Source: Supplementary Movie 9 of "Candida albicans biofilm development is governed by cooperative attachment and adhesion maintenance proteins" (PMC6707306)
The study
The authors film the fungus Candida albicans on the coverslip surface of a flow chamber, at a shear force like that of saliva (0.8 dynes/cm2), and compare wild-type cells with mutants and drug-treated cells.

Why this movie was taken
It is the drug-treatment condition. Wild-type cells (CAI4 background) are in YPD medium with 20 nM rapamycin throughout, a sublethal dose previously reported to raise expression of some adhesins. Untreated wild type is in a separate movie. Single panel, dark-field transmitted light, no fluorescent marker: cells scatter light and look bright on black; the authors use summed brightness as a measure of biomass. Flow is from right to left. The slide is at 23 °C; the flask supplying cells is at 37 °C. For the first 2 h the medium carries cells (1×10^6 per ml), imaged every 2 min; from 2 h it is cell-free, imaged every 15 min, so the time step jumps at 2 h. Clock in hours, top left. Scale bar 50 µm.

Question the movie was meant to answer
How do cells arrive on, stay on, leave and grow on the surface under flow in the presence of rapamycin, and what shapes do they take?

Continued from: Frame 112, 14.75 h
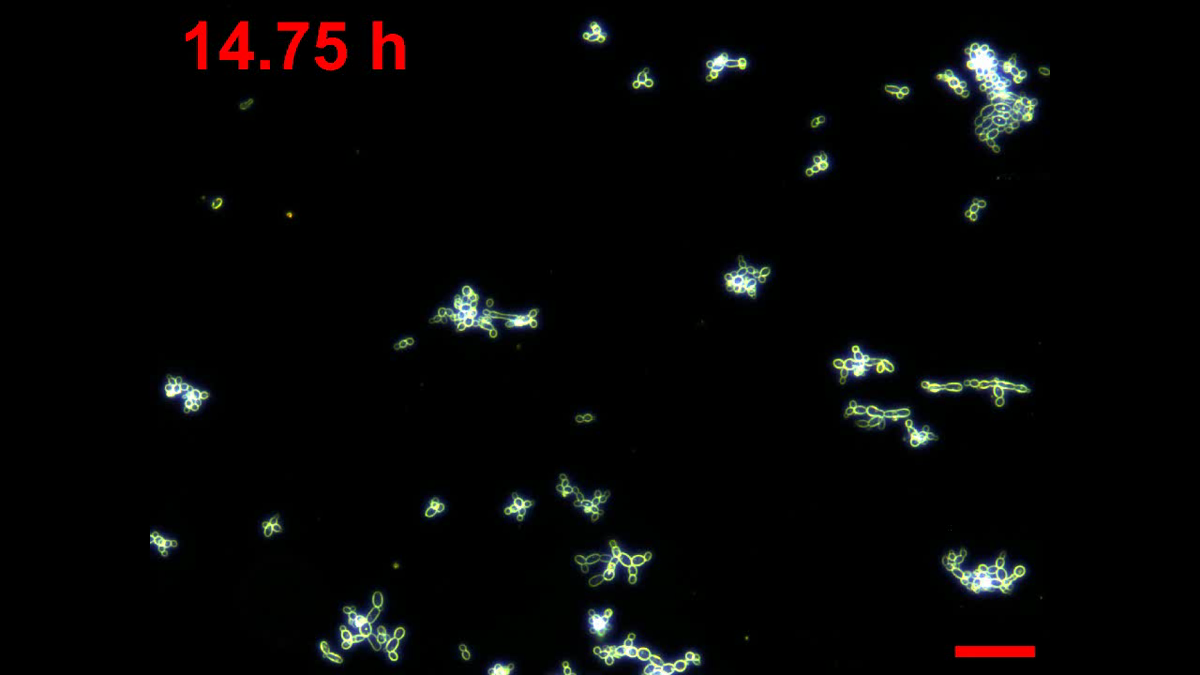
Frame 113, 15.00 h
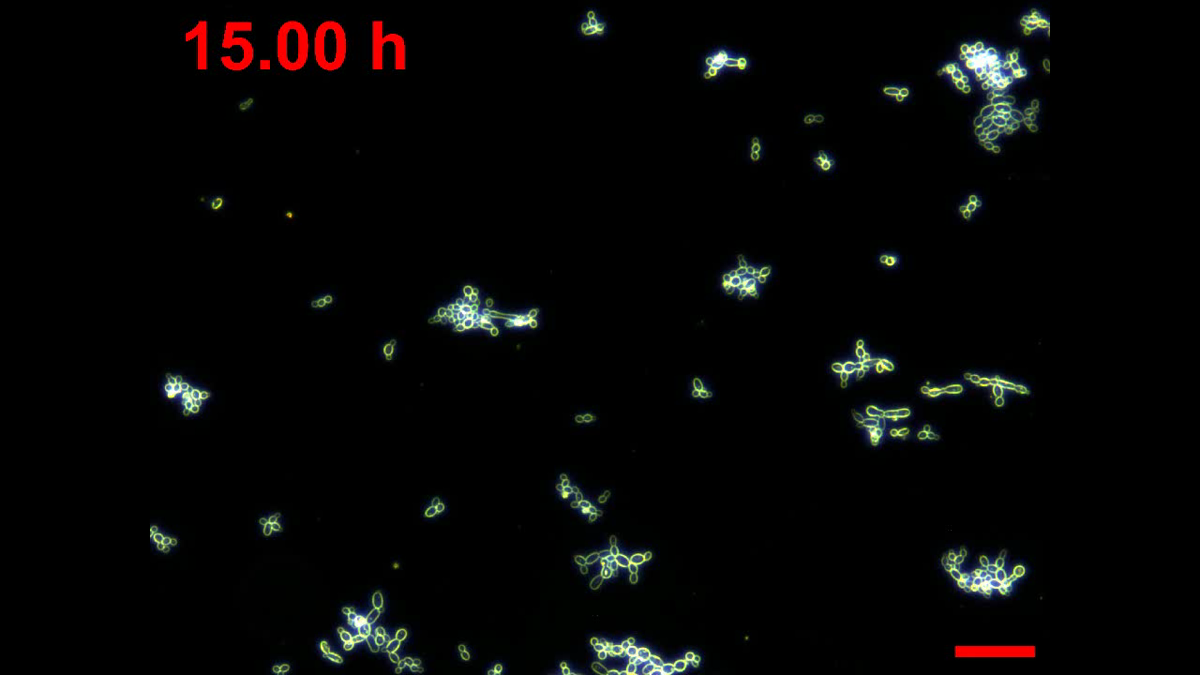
A further synchronised bout of turnover ends the quiet stretch: within 15 minutes, attached Candida lose cells, unfold and gain neighbours across the field. A six-cell cluster in the lower field and a triplet near the upper edge vanish. The clump that had drawn together near the lower edge is also gone, although the chain beside it is now bulkier, so it may have toppled onto it.

Several bright cores open into countable cells, including the crowded upstream groups. Probably cells stacked above the glass were stripped or swung flat while the layer touching it held. One upstream group breaks into a doublet and triplet, and about five small groups appear on bare glass. Some could be re-caught local fragments, others cells shed upstream.

Simultaneous change in separated groups again favours a flow disturbance. The central doublet, small and low, is unmoved. The constricted junctions persist without clear hyphae, and any budding is masked by this rearrangement, so rapamycin's effect on growth cannot be judged here.

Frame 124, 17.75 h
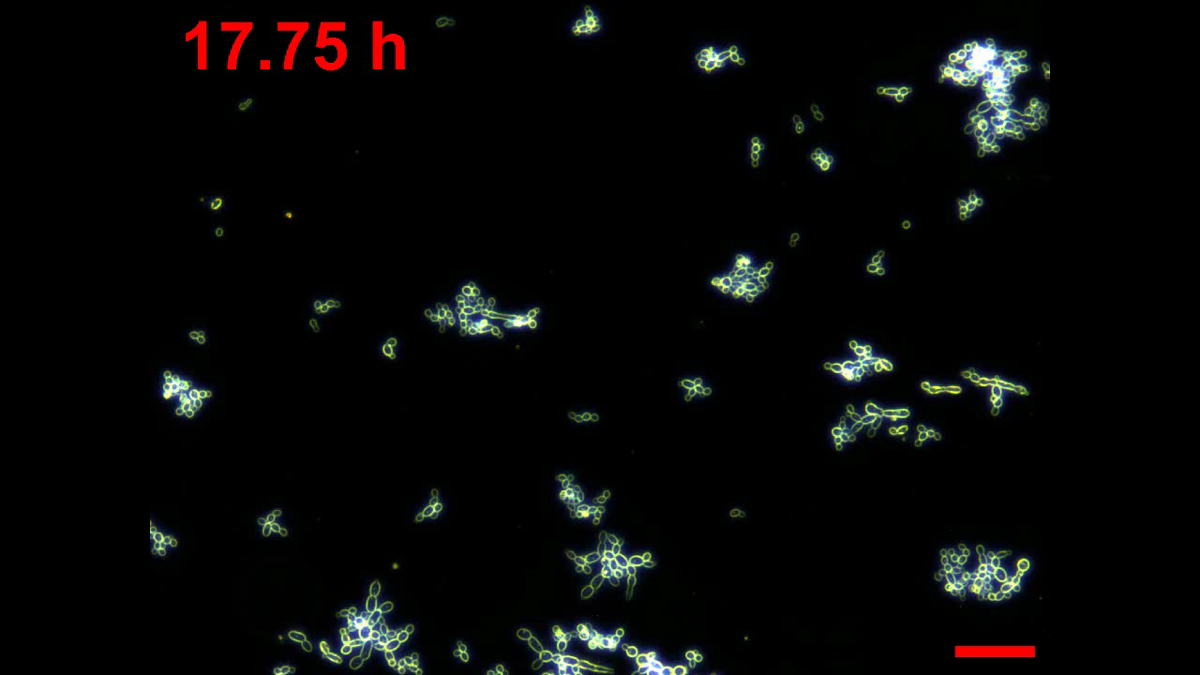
Budding drives much of the visible change as attached Candida mostly calms, after one more synchronised bout. Between 15.50 and 15.75 h the upstream-corner group leaves view, a dense core near the lower edge unfolds, and a clump swings downstream. Little is lost after that, although the large upstream aggregate brightens again by 16.50 h, probably by capture or stacking.

The central doublet becomes a chain of about four cells, so it was slow earlier, not arrested. A triplet in mid-field branches into four or five cells. Other small groups also add oval cells at constricted junctions, so growth under rapamycin continues mostly as yeast or pseudohyphae, without clear hyphae.

Some daughters also appear to separate: by 17.25 h two budded cells about 11 µm apart replace a budded doublet in the upper field. Several single cells and doublets appear on bare glass after 15.50 h and mostly stay. They are probably daughters released from nearby or upstream colonies, which would seed new sites.

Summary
Candida albicans colonises this glass through a balance of landing, holding, slipping, budding and loss. During seeding (to 2 h) most settlers arrived as chains or groups, which appeared within one two-minute step from 0.27 h, far too fast for budding. They probably gripped the glass and each other through wall adhesins. Some groups slid under shear and re-caught, as at 0.97–1.17 h and probably 1.77–1.80 h. Cells were already growing: two filament-like cells extended at about 4–5 µm/h, slowing to under 2 µm/h after 2 h as budding took over.

In cell-free medium, most abrupt change fell into synchronised 15-minute steps of landing, unfolding and loss. The first large one, 4.00–4.25 h, brought most new groups and removed a dense mass caught by 3.50 h. Others followed at 5.75, 7.25–7.50, 8.50–8.75, 9.75–10.25, 12.25, 12.75, 13.25, 15.00 and 15.75 h, with slow budding between them. Only the 13.25 h step caused a large net loss, about 15% of covered area.

The field rose from about three objects at 0.07 h to roughly sixteen at 1.93 h and over forty cells and groups by 17.75 h, yet only about 5% of the glass was covered.

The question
The movie shows clearly how cells arrive (mostly preformed groups, 0.27–2.00 h), stay (several founders hold for the whole movie), leave (whole groups or broken parts, 4.25, 8.75, 13.25 and 15.00 h) and grow (elongation in seeding, then budding). The shapes are round to oval yeast in branched clusters and constricted, elongated pseudohypha-like cells, with no clear hyphae and no continuous biofilm by 17.75 h.

Rapamycin's own effect needs the untreated movie. There, settlers also arrive as groups of similar length (median about 15 µm, against 16 µm here), so clumped arrival is not a sign of the drug; in other work 20 nM did not aggregate cells in YPD [PMC2631134]. Untreated cells also bud as yeast, as expected at room temperature [PMC5715965]. Two differences stand out. Treated cells hold better: losses between 2 h and 17.75 h sum to about 1.1 times the area present, against 3.7 times untreated, where covered area falls by over a third by 7.25 h. Treated cells grow more slowly: in quiet intervals after 4 h, covered area doubles in about 7–14 h, against 3–4 h untreated. Untreated cells still cover more glass at the end (about 13%), having started with roughly three times as many groups. With one field each, this supports stronger retention at a cost to growth, but neither proves it nor shows which adhesin acts. Slower growth could itself help retention, by keeping colonies small and drag low.

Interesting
First, separated groups slip, open or vanish within the same 15-minute step. Untreated cells do this too, at partly different times, so the bouts do not depend on rapamycin. They could be brief flow disturbances, showers of shed clumps, or both. I am confident of the synchrony, not of the cause. Recording flow or pressure during fast imaging, and imposing controlled pulses, would test it.

Second, neighbours grow unequally. One constricted chain near the upstream edge barely changes between 11.50 and 17.75 h, while the two beside it branch and thicken. This could reflect cell age, damage or unequal TOR inhibition. I am fairly sure of the difference and unsure of the reason. Lineage tracking with a viability dye and a TORC1-activity reporter, with and without rapamycin, would test it.

Third, the weaker bond varies. Groups slide intact at 0.97–1.17 h, whereas by 8.75 h a remnant keeps its place after its partners are lost. Contact with the glass may strengthen with time, or accumulated cells may add drag. This is moderately supported. Stepped shear at different ages, in adhesin and cell-separation mutants, would test it.

